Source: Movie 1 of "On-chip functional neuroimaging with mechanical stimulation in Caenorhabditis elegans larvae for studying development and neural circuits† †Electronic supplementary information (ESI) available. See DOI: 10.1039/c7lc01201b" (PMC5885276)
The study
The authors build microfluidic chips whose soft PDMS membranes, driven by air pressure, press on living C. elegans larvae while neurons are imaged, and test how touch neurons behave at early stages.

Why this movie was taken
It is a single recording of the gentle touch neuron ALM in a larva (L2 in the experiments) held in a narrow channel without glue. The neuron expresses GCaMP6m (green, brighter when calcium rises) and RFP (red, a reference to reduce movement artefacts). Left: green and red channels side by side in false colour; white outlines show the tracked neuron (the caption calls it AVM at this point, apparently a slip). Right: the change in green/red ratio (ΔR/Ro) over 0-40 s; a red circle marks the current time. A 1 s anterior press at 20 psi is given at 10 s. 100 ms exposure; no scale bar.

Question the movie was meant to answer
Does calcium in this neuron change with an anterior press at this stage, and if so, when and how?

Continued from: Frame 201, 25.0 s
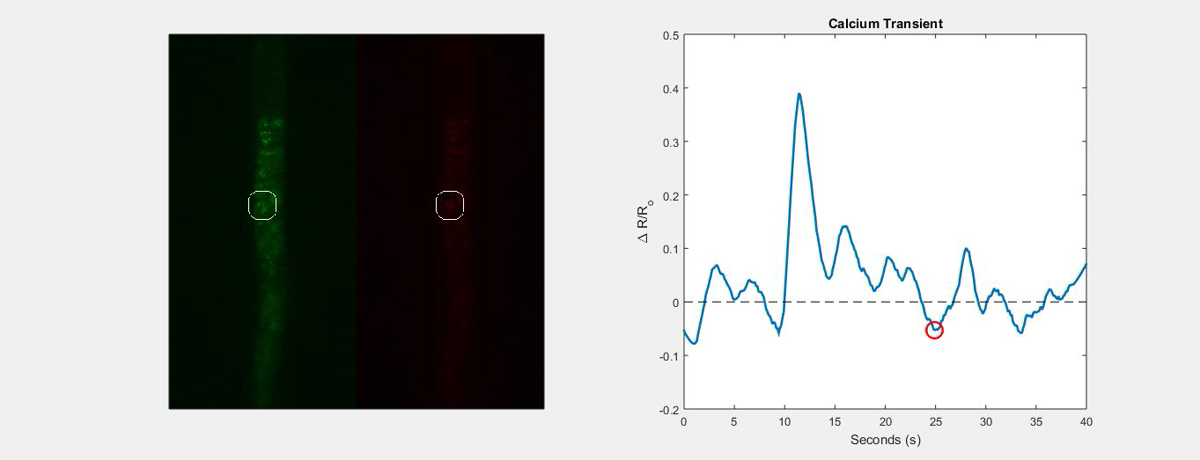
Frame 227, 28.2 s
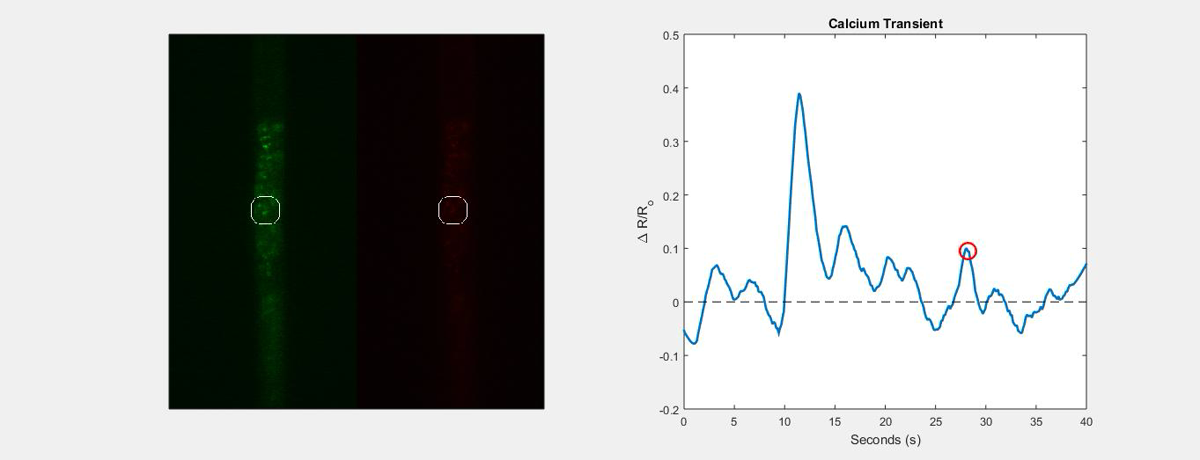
ALM goes through another unprompted swing: its ratio rises from about −0.05 to +0.10 with no "Stim On", then starts down by 28.2 s. It climbs slowly, nearly pauses just below zero around 26.5 s, then gains about 0.07 per second on average to a peak near 28 s. That is about a quarter of the touch rate, and the total rise of 0.15 matches the swing before the press, so this is probably spontaneous fluctuation rather than a delayed touch response.

The faster phase coincides with the larva's body straightening behind the soma, mostly between 27.1 and 27.8 s, while soma and granules slide slightly along the channel together. The tracked spot gains about a third in contrast in GCaMP6m from about 26 s while RFP dims slightly, so a small calcium entry is more credible here than in the earlier swings. The extra contrast appears before most of the ratio rise, and two specks now lie within the outline, so background or focus still cannot be excluded. Changing skin strain could admit a little calcium, but straightening by 5.2 s came with a falling ratio, so posture has no fixed effect. This rebound weakens my reading of the falling troughs as slow calcium clearance.

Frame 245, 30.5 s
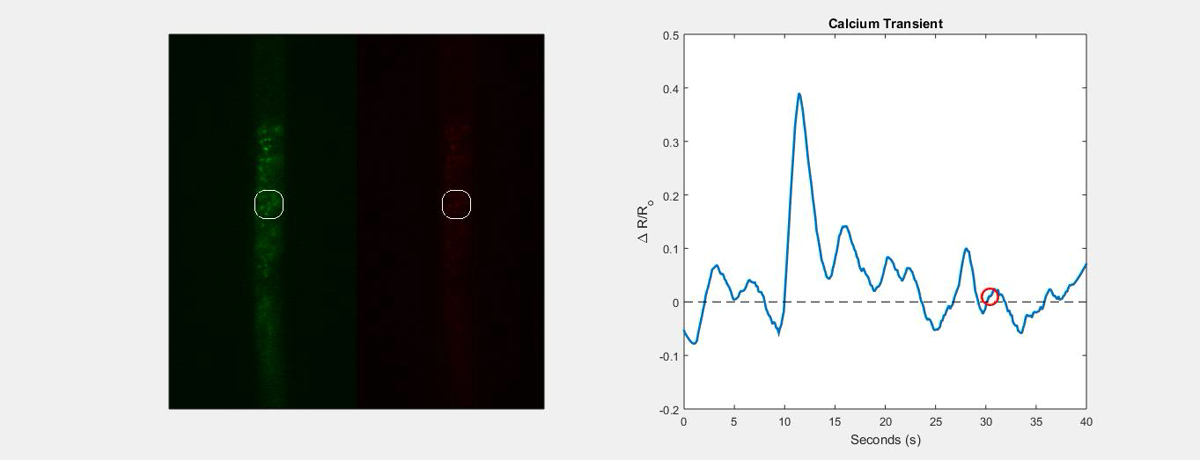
ALM completes the unprompted swing, then starts a smaller upturn, again without "Stim On". Its ratio falls from about +0.095 to −0.02 by 29.8 s, then recovers to about +0.01 by 30.5 s. The fastest part of the fall, between 28.6 and 29.0 s, reaches about 0.12 per second, close to the 0.15 after the press. A quick fall is therefore not specific to touch; the steep rise and large peak set the touch response apart.

A brief, weak calcium entry followed by pumping could produce this swing. However, the gap between the soma and the granular tissue narrows slightly as the ratio falls, and both nearly stop by about 29.8 s, when the ratio turns. The soma is also harder to separate from neighbouring specks in GCaMP6m, while the granules become clearer in RFP. Changing tissue background therefore seems at least as likely, probably as the gut shifts past the soma or the tracking outline settles between specks.

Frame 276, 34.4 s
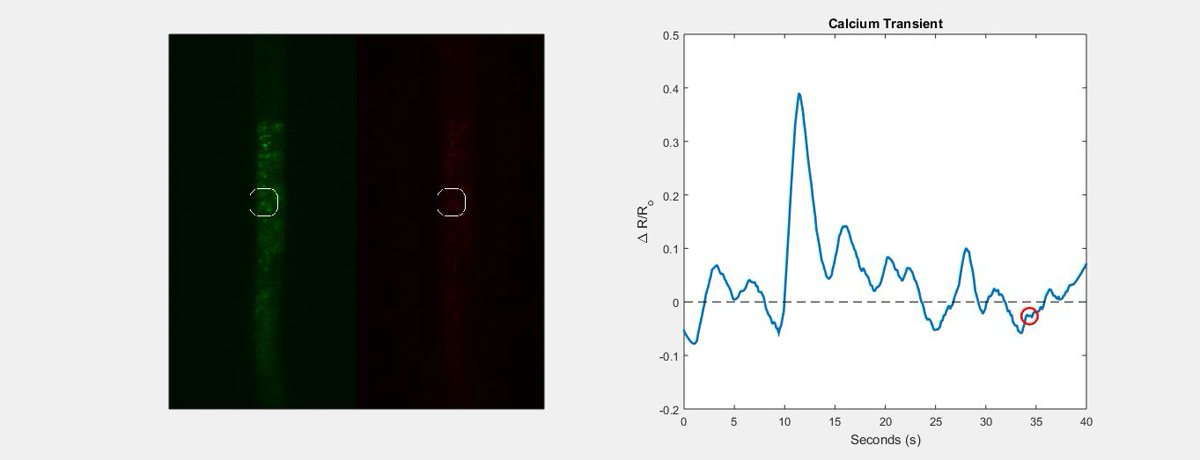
ALM stays at rest through another small swing, without "Stim On". Its ratio peaks near +0.02 around 31 s, sinks to about −0.06 by 33.6 s, and recovers to about −0.025 by 34.4 s. The fall averages only about 0.035 per second, and the trough matches the lowest point just before the press. More than 20 s after touch, ALM therefore shows no lasting calcium load and no delayed second response.

Resting calcium could dip slightly as pumping briefly exceeds a small leak, but for most of the interval the soma is too faint in GCaMP6m and RFP to confirm that. The tracking outline also steps sideways and back several times while the granules stay nearly in place, probably because tracking catches neighbouring specks. In the last half second it moves toward the granules and sits off-centre from the spot brightest in both GCaMP6m and RFP, which is probably the soma. Changing tissue background is thus at least as likely a cause of the swing. Some small sideways soma shifts I described earlier may likewise have been tracking jumps.

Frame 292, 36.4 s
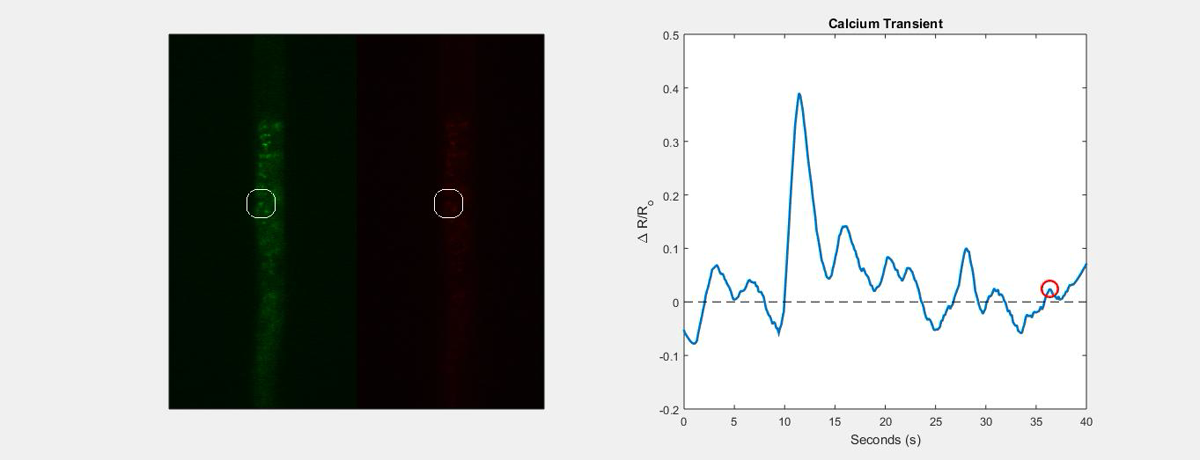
ALM drifts back above its average ratio in another unprompted swing, again without "Stim On". Its ratio creeps from about −0.025 to −0.01 by 35.8 s, then rises faster to about +0.025 at 36.4 s. Even the quickest part, roughly 0.05 per second, is about a sixth of the touch rate, and the peak stays well within the pre-press range, so a new touch response is unlikely.

The larva's body beyond the soma is more bent by 36.4 s, so body-wall muscles are probably still active. Bending might strain the skin and admit a little calcium into ALM, but the bends at 8.6 and 25.0 s came with falling ratios, which weakens any simple link between posture and calcium. A spot that is probably the soma stands out in RFP around 35.4 s, more clearly than in the preceding few seconds, and then fades as the ratio rises. It lies toward the edge of the tracking outline, with a second speck that is weaker in RFP nearer the centre. Falling RFP and off-centre tracking could therefore produce this rise without any calcium change.

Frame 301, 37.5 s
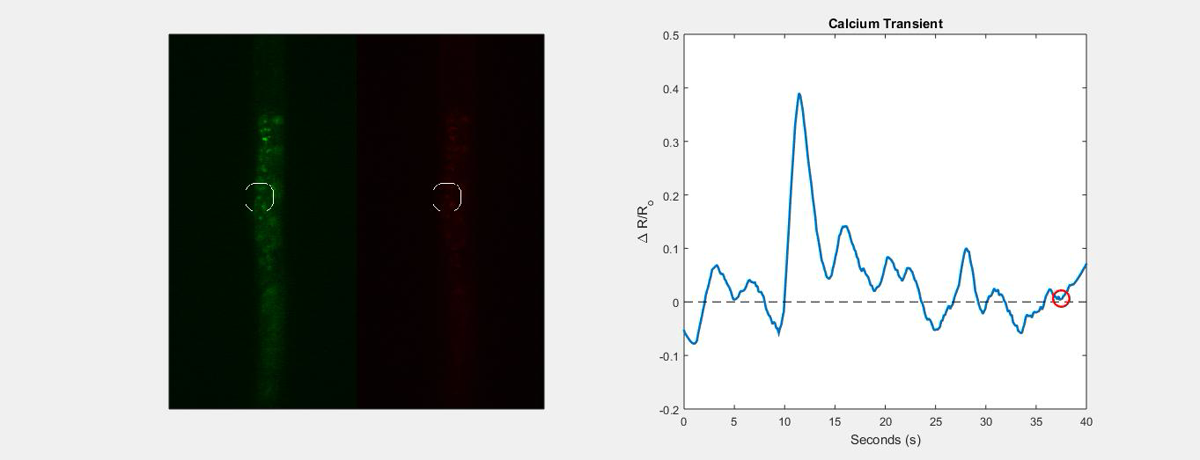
ALM stays near resting calcium: its small rise ends, and the ratio slips from about +0.025 to +0.01 by 36.8 s, then nearly levels off to 37.5 s, without "Stim On". A fall of only about 0.02 is too small to identify as calcium clearance. The RFP-bright spot that is probably the soma shows no matching fading in GCaMP6m, though it lies toward the edge of the tracking outline, so the ratio mixes it with neighbouring tissue.

The larva meanwhile straightens its body beyond the soma, most clearly after 37.1 s, probably as the body-wall muscles that held the bend relax. Soma and granular tissue slide slightly along the channel together, keeping nearly the same spacing, so the body seems to shift as a unit rather than the gut moving past ALM. Most of the ratio fall comes before the clearest straightening, during which the ratio barely changes. Earlier straightenings came with a fall (5.2 s) and a rise (28.2 s), so bending alone probably does not drive calcium in ALM.

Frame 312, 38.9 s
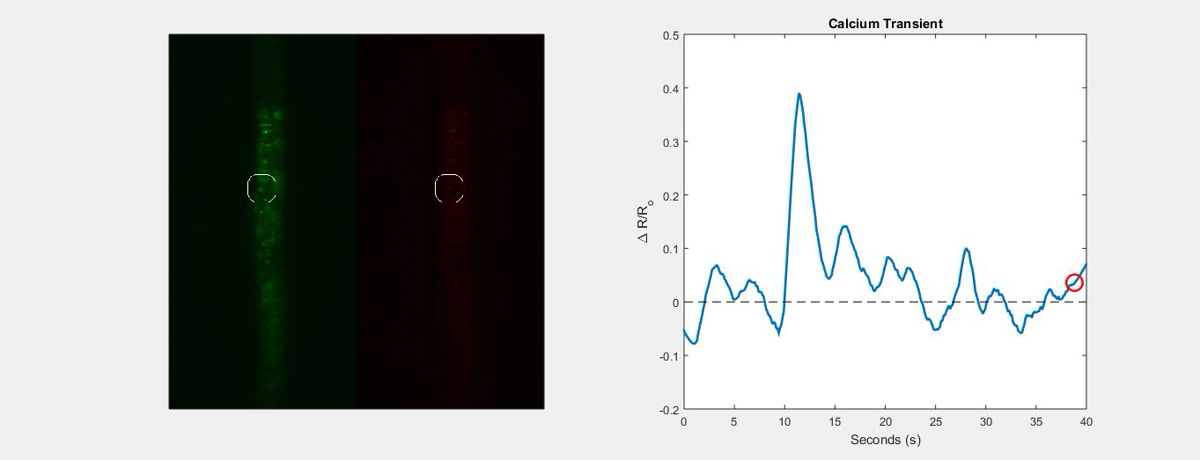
ALM's ratio stays near rest but begins another slow, small rise, again without "Stim On". It goes from about +0.01 to +0.03 by 38.4 s, then nearly pauses, reaching about +0.035 at 38.9 s. Even the quicker part is about 0.04 per second, roughly an eighth of the touch rate, so a new touch response is very unlikely.

The measurement is now losing the neuron. Granular tissue creeps along the channel as the unglued animal probably slips, and the tracking outline moves slightly faster in the same direction. The RFP-bright spot that is probably ALM's soma keeps its distance from the granules, so it lies at the outline's edge by 38.4 s and has faded in both GCaMP6m and RFP by 38.9 s. Fading in both points to lost focus rather than lost calcium. The outline is left centred on a neighbouring speck that is weaker in RFP, probably a gut granule. The larva's body beyond the soma stays nearly straight, so bending does not explain the rise; replacement of the soma by other tissue probably does.

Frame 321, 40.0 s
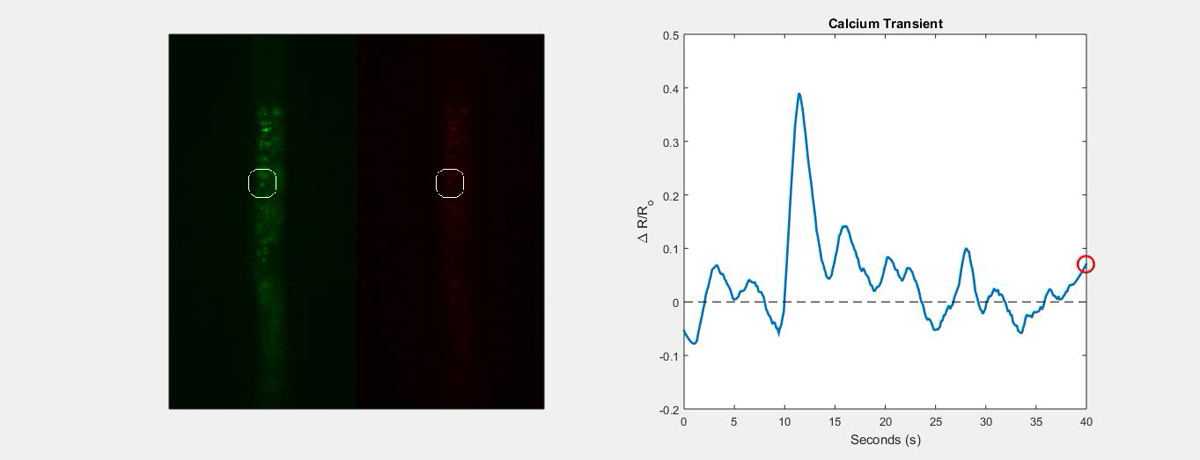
ALM can probably no longer be read at the end of the recording, although the trace still rises slowly without "Stim On". The ratio climbs from about +0.035 to +0.07, roughly 0.03 per second or a tenth of the touch rate, and only reaches the pre-press maximum. The tracking outline is centred on a compact speck that lay beside the soma a few seconds earlier, probably a gut granule. Where the soma should be, no RFP-bright spot remains. GCaMP6m in the outline stays nearly steady while RFP is lower than before the tracking drifted, so this rise is not good evidence for calcium entry.

Overall, this ALM does respond to an anterior press at the L2 stage. Its soma brightens in GCaMP6m but not RFP within about 0.6 s of the press label, the smoothed ratio peaks near +0.39 at about 11.5 s, and it re-enters the resting range by about 14 s. No later swing matches that speed or size. A single press in one animal cannot show how reliable the response is, or which channels carry it.

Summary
ALM senses gentle touch through a process beneath the anterior skin. In other preparations, indentation opens MEC-4/MEC-10 channels, depolarisation admits calcium through voltage-gated channels, and the neuron helps drive backward escape. This movie shows only calcium at the soma.

Before the press, the GCaMP6m/RFP ratio wandered between about −0.08 and +0.07 as the unglued larva bent and its gut slid past the soma. "Stim On" appeared at 10.1 s, tissue visibly moved at about 10.4–10.6 s, and from about 10.75 s the soma brightened in GCaMP6m while RFP stayed flat. The smoothed ratio reached +0.29 at 11.0 s and peaked near +0.39 at 11.5 s. Removal then overtook entry: the ratio fell to +0.12 by 13.4 s and re-entered the pre-press range by 14.1 s.

Smaller, slower swings followed without another press, peaking near +0.14 at 16 s and +0.10 at 28 s. The first came without any brightening of the soma, so it is probably background or focus. After about 34 s tracking drifted off the probable soma, so the final rise to +0.07 probably does not report ALM.

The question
Yes: calcium in this ALM rises with the anterior press. The movie answers this clearly for one press in one larva, but only partly for exact timing and reliability. The soma starts to brighten about 0.6 s after the label appears, and the ratio peak is more than five times the pre-press maximum. Recovery takes about 2.6 s from the peak. The frames at 11.0, 11.1 and 13.4 s show this; those at 18.5 and 30.5 s show no comparable later event. The trace seems to average over roughly a second, so its upturn before and at the label is not a latency. The granules farthest from the soma kept a steady ratio through the press, which argues against a general optical artefact, but a patch beside the soma also brightened by about a fifth. The stage comes from the background, and no control shows which channels carry the response.

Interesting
1. ALM's ratio kept rising for about 0.4 s after "Stim On" disappeared, but the soma itself was near its brightest by about 11.1 s and stayed there until about 12 s. Smoothing accounts for much of the apparent lag. Release may still have reopened touch channels and helped hold the plateau, as on and off currents are similar in other recordings (PMC6692131). I have low confidence in a release response. Vary press duration: a release-driven component should follow the offset. Measure membrane position and use unsmoothed data.

2. The ratio swung over several seconds without touch, and bending had no fixed relation to its direction. Several swings came as RFP or focus changed; the one near 28 s came with some gain in GCaMP6m alone. Their calcium origin is uncertain. Compare unpressed larvae, *mec-4* mutants and animals expressing calcium-insensitive GFP with RFP; swings persisting with GFP would indicate artefact.

3. The gut slid past the nearly stationary soma by about a third of a body width before the press, and back at about 18 s. Tissue on both sides of the soma moved the same way, so sliding fits better than stretch or shortening. Neither slide produced a touch-sized signal when no press followed, so ALM may be shielded from internal movement, or such movement may strain the skin too little. I am confident in the sliding, not in its cause. Label body wall and gut separately and track both.

